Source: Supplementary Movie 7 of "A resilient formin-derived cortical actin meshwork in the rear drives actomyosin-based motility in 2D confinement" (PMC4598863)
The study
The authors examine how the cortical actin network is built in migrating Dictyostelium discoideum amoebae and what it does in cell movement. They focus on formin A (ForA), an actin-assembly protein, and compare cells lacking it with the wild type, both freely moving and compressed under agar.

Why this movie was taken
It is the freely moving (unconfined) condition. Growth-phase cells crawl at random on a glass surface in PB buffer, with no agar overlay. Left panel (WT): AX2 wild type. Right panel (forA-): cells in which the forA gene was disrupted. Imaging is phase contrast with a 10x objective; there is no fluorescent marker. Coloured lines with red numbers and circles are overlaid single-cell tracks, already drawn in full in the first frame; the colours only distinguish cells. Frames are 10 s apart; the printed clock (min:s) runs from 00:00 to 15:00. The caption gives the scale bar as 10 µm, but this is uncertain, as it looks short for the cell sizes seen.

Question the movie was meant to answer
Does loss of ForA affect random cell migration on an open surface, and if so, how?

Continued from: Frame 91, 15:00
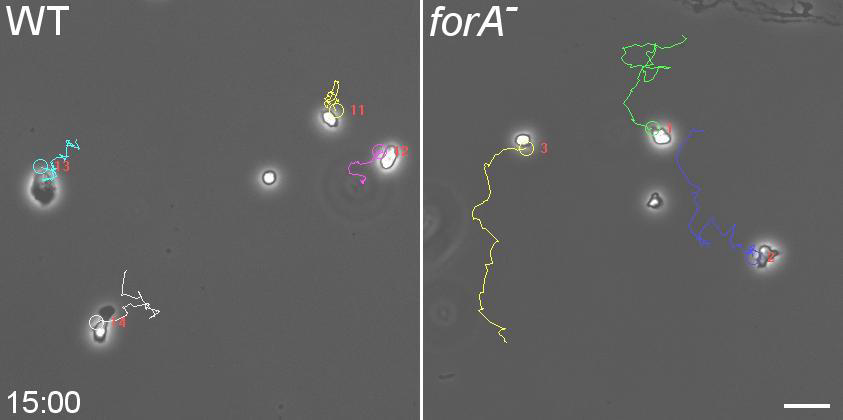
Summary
Both strains crawl by cycles of spreading, choosing one front and drawing in the rest of the cell. Actin assembly, probably Arp2/3-driven, extends thin lobes; thick cytoplasm then fills one of them, and myosin II probably helps retract the others. Phase contrast shows none of these molecules directly, and some lobes could be blebs. Myosin II need not be the only source of contraction: in the study's companion recording on glass, cells lacking both myosin II and ForA still spread, compact and creep.

Cells lacking ForA complete every step. forA- cell 3 settles a contest between opposed ends by 01:40, advances in successive steps from 09:00 to 10:50, and rounds at 12:40 and 14:20. forA- cell 1 rounds near 05:20, 06:40 and 10:40, then from 11:00 to 12:00 sends out a front and pours its body into it. forA- cell 2 withdraws a side arm between 02:50 and 03:20 and ends many-lobed.

Wild-type cells make the same movements. Cell 14 spreads, reverses at 06:20-06:50 and spreads again at 10:50. Cell 12 pours its body into a new lobe between 05:50 and 06:50, but otherwise mostly pauses, as does 11. By 15:00 the mutants have gone farther.

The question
The movie answers partly. Losing ForA clearly does not prevent random migration on an open surface: comparing 00:00 with 15:00, the three tracked mutants end about 7, 9 and 15 compact cell diameters from their starts. The four tracked wild-type cells end from less than 1 to about 4 diameters away. The paths themselves, sampled once a minute, are also longer in the mutants (roughly 16-20 diameters against 4-11), so straighter movement alone does not explain the gap.

This suggests faster migration without ForA, but does not prove it. The sample is seven cells and they may have been selected. Other work reports that combined loss of ForA, ForE and ForH even slightly increases unconfined migration [PMC11524191], which agrees in direction. The motionless untracked body inside each field never protrudes and is probably dead or dormant, so it is not evidence on mobility; one further mutant reshapes at the field edge. Wild-type cell 14 matches or beats some mutants around 06:50 and 09:40, and the mutant lead builds unevenly.

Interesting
First, cells of both strains round up and respread without dividing (wild-type 12 near 01:10 and 10:50; forA- 1 near 05:20, 06:40 and 10:40; forA- 3 at 12:40). This could be a cycle of adhesion loss or cortical tension. I am confident of the rounding, not its cause. Interference reflection imaging with labelled myosin II would separate these, and long tracking would show whether frequency differs by strain.

Second, spreading and travel can be uncoupled: wild-type 14 (10:50) and forA- 2 (13:00) become thin and lobed while barely moving, and wild-type 13 twice stretches into two thick ends (07:40-08:00, 11:20-11:30) without dividing, perhaps because lobes pull against each other. I am moderately sure. Traction force microscopy with an Arp2/3 or actin reporter would test it.

Third, persistence varies among mutants: net distance is about 0.8 of path length in forA- 3, 0.5 in forA- 2 and 0.3 in forA- 1, which loops before leaving; wild-type cells range from 0.1 to 0.5. Loss of ForA might alter front stability, but three cells make this a guess. Tracking many cells, including ForA-rescued ones, would measure turning separately from speed.

